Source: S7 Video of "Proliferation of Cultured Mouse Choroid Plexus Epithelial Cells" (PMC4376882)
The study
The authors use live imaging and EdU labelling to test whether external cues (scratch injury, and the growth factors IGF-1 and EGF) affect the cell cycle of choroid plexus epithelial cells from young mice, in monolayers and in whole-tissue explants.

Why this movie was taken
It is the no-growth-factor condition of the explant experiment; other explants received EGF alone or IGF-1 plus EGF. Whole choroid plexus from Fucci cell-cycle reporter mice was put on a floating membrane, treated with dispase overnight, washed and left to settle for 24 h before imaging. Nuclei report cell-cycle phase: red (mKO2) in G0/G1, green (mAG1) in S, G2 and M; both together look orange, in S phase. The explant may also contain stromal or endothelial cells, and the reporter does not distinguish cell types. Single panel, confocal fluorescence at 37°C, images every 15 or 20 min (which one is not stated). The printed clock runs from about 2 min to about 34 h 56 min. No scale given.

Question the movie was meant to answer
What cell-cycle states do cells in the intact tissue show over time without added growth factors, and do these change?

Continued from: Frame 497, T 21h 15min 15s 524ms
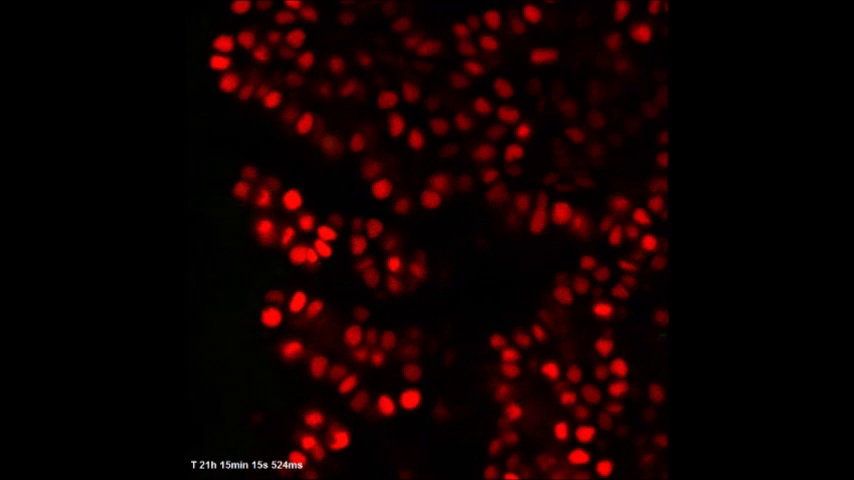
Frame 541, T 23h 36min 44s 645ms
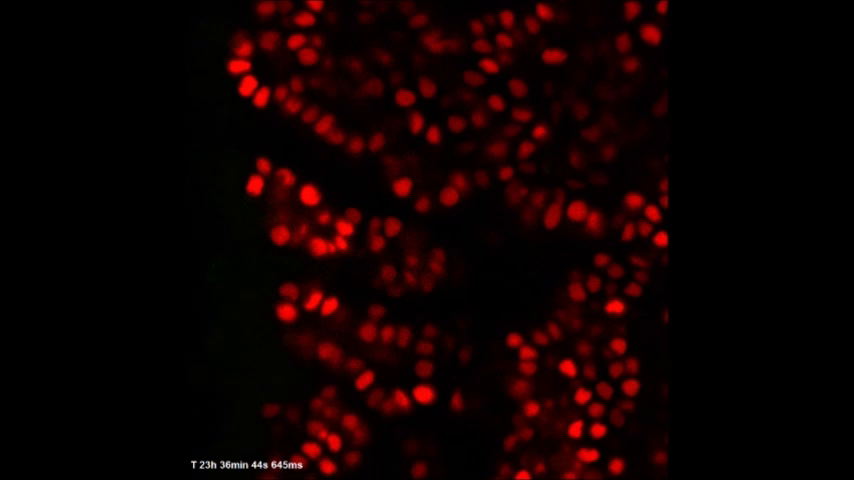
After almost a full day nearly all cells remain in G0/G1 and I see no division, so disturbance by dispase alone has not visibly driven the tissue into cycle. The exception is still the candidate beside the frond's wall: its mAG1-channel signal peaks at about five times the usual level at 21 h 44 min, dims, is weakly back at 23 h 8 min and is gone when the section changes at 23 h 37 min. It never becomes a strongly mAG1-positive, mKO2-negative nucleus, so S-phase entry is possible but not established.

Until about 23 h 8 min the explant slides with most nuclei keeping their neighbours and mKO2; the outer folds jump ahead once, by 21 h 44 min, and the rest then catches up. By 23 h 37 min several separate folds change together. One fold's border sharpens into a single-file row, the small open-space group dims along with its brightest nucleus, and the few bright nuclei of the lowest outer group give way to a cluster of smaller mKO2-positive ones. So broad and abrupt a change fits a focus step or sudden tissue tilt, not divisions; its persistence is still unknown.

The long nucleus across the cleft now looks like a rounded body with a dim extension, making overlapping or tilted nuclei more likely than one elongated stromal nucleus.

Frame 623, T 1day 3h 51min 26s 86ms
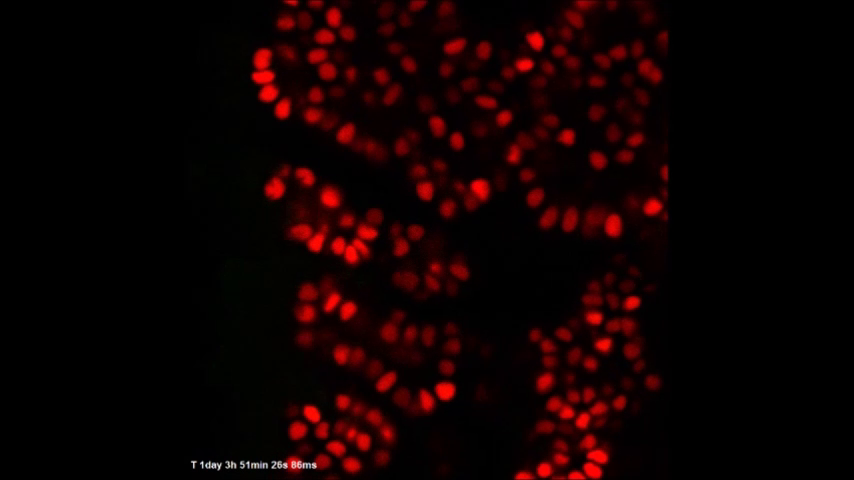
The cells in view remain in G0/G1 at almost 28 h: no nucleus gains clear mAG1 or turns double-positive, the earlier weak candidate is not seen again, and I see no division. After holding until about 24 h 5 min, the whole section changes by 25 h 2 min and stays there at 25 h 30 min. Nuclei fill the gap between the lower outer fold and the folds across the space, and several outer-fold rows disappear. At 25 h 58 min it snaps back: the gap is dark again, and many of the same nuclei return in the same neighbour order. Such a reversible change across separate folds fits a focus excursion, not remodelling or cell turnover, and the tissue it exposed at another depth also carries only mKO2.

The recovery is incomplete, least so in the outer folds. The wall across the cleft is now a row of separate upright oval nuclei around a darker core, probably edge-on epithelium, which further weakens a single long stromal nucleus. The nearby group looks more crowded, but its abrupt change fits a different optical section rather than proliferation. Slow sliding then resumes.

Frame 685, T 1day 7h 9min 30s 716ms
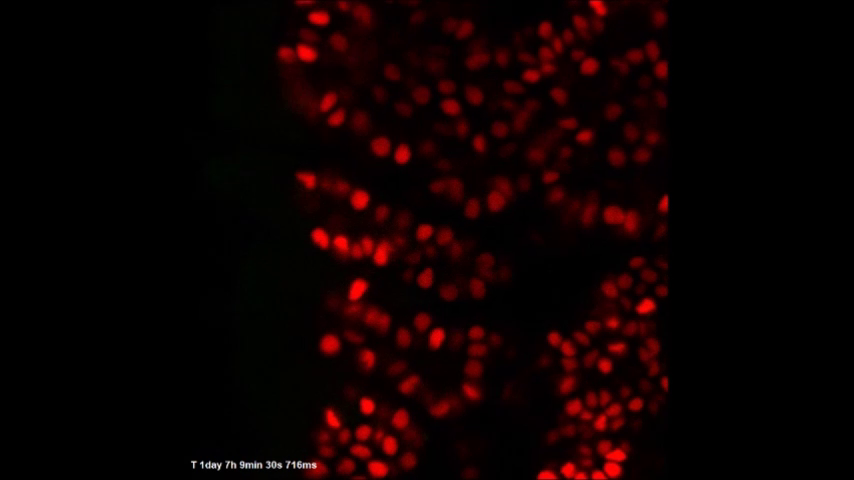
The cells remain in G0/G1 past 31 h: no nucleus gains clear mAG1 or turns double-positive, and I see no division. Until about 30 h 13 min the explant slides slowly with its neighbour order mostly preserved. Small changes occur in the outer folds, such as a single nucleus brightening at the outer edge of the looped fold.

By 30 h 41 min several separate folds have changed together, and they hold to 31 h 9 min. The stack of bright nuclei capping the upper outer fold gives way to haze and a few others, and the rounded fold below becomes two roughly parallel rows, probably its two epithelial walls cut edge-on. The upright row across the cleft blurs, while the small open-space group gains sharper mKO2-positive nuclei. The outer folds now resemble the section exposed briefly at 25 h, so the tissue has probably returned to that depth. A focus step on uneven tissue, or a tilt of the outer folds, explains this better than cell loss or cycling, but whether it reverses is not yet known. The newly sectioned cells are also out of S/G2/M.

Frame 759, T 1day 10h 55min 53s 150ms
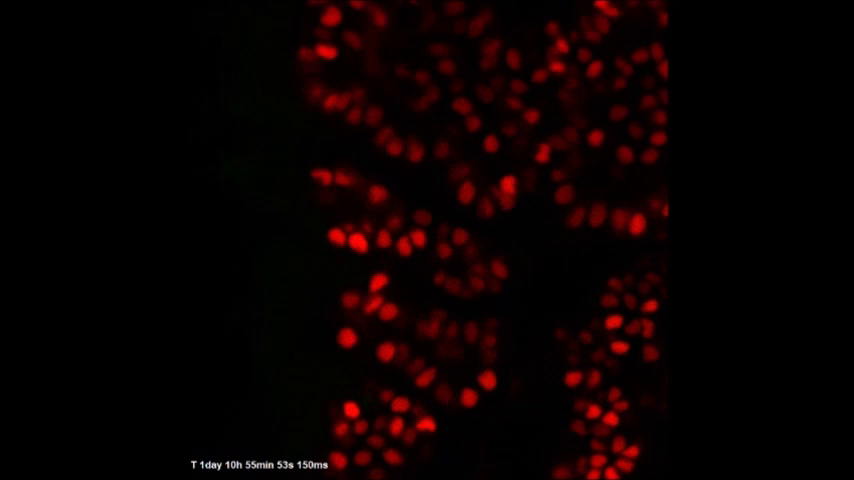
The cells in view end the recording in G0/G1: at almost 35 h no nucleus shows clear mAG1 or double-positive signal, and I see no division. Apart from the one weak candidate at about 16 to 23 h, the visible cells showed no detectable S-phase entry without added growth factor, as expected of a slowly renewing epithelium. This cannot separate quiescence from a long G1, and cells that left the section were not followed throughout. The faint mAG1-channel veil persists along the explant's outer margin and travels with it; a few brighter knots in it lack mKO2 and sharp outlines, so autofluorescent material is likelier than out-of-focus S/G2/M cells.

The folds hold their new section until about 32 h 34 min, so the previous change lasted a while. By 33 h 31 min several folds change together, largely revert by 33 h 59 min, then change further the same way by the end. The upright row across the cleft sharpens again, while the looped fold's side wall dims and faint nuclei fill its interior. This back-and-forth favours focus shifts on uneven tissue over remodelling, including for the previous change. Beneath it the explant slides slowly to about 32 h 34 min, the outer folds a little faster, and then nearly stops with neighbour order kept, so its epithelium probably remains cohesive.

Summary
The choroid plexus is a folded, single-layered secretory epithelium over vascular stroma. It renews very slowly in the animal, so its cells are expected to be out of cycle. Fucci reports this through Cdt1-mKO2, which builds up in G0/G1, and geminin-mAG1, which marks S to M.

At 2 min essentially every visible nucleus carries only mKO2, and this holds for nearly all to almost 35 h. Nuclei that fade or appear do so without mAG1, so they are probably crossing the focal plane. One nucleus on the cleft side of the frond's wall is an exception: weak mAG1-channel signal alongside mKO2 at about 16 to 18 h and again at 20 to 23 h.

The tissue's position and section are what change. The frond's section changes within the first hour, then the explant slides, mostly with neighbour order preserved. Edge-on rows emerge by 7 h. Outer folds move farther than the dense mosaic at about 9 to 13 h and 16 to 17 h, and a looped fold is sectioned by 21 h. Reversible changes around 14 h, 25 h and 33 h are probably focus shifts. Whether cells drive any of this movement is unknown.

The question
Without added growth factor, visible cells stay overwhelmingly in G0/G1. The frames at 2 min, 7 h 6 min, 13 h 42 min and 34 h 56 min show mKO2-positive nuclei and no clear mAG1-positive or double-positive nucleus; 21 h 15 min shows only the weak candidate. I saw no division. Images are about 28 min apart, so a cell that stayed in focus through S to M should have been caught.

The companion explants show that mAG1 can be detected in this tissue: with IGF-1 plus EGF several nuclei per image are strongly mAG1-positive from about 14 h, and with EGF alone a few from about 18 h, whereas none here comes near that level. In one cell given both factors, mAG1 rose steadily from first detection to strong over about 5 h; the candidate here did not build up, so S-phase entry is possible but unproven. These are single explants, and equal imaging settings are assumed. Cells left focus, cell types are not distinguished, and G0 cannot be separated from a long G1.

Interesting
1. The weak candidate could be abortive or slow S-phase entry, a dying or autofluorescent cell, or an epiplexus macrophage, which sits on the ventricular surface of the plexus (PMC7758622). Confidence in S phase is low. EdU with IBA1, transthyretin and cleaved caspase-3 staining, plus z-stacks, would test it. A faint mAG1-channel veil along the explant's outer margin, without nuclear outlines and seen at margins of the treated explants too, is probably autofluorescence.

2. Some large, sharply outlined nuclei stay dim among bright neighbours in the dense mosaic. One holds a nearly constant mKO2 level for over six hours (about 10 h 24 min to 17 h), which argues against recent G1 entry, since mKO2 should then rise. A different cell type, polyploidy or low expression remain. DNA-content, Ki67, p27 and transthyretin staining would test this.

3. Outer folds sometimes travel about twice as far as the dense mosaic, yet single-file rows and neighbour order persist after dispase. Cohesion is moderately certain, probably through surviving junctions; active contraction is a guess, because tilting and settling compete. Three-dimensional imaging with membrane landmarks, with and without blebbistatin, and ZO-1, E-cadherin and laminin staining would separate them.

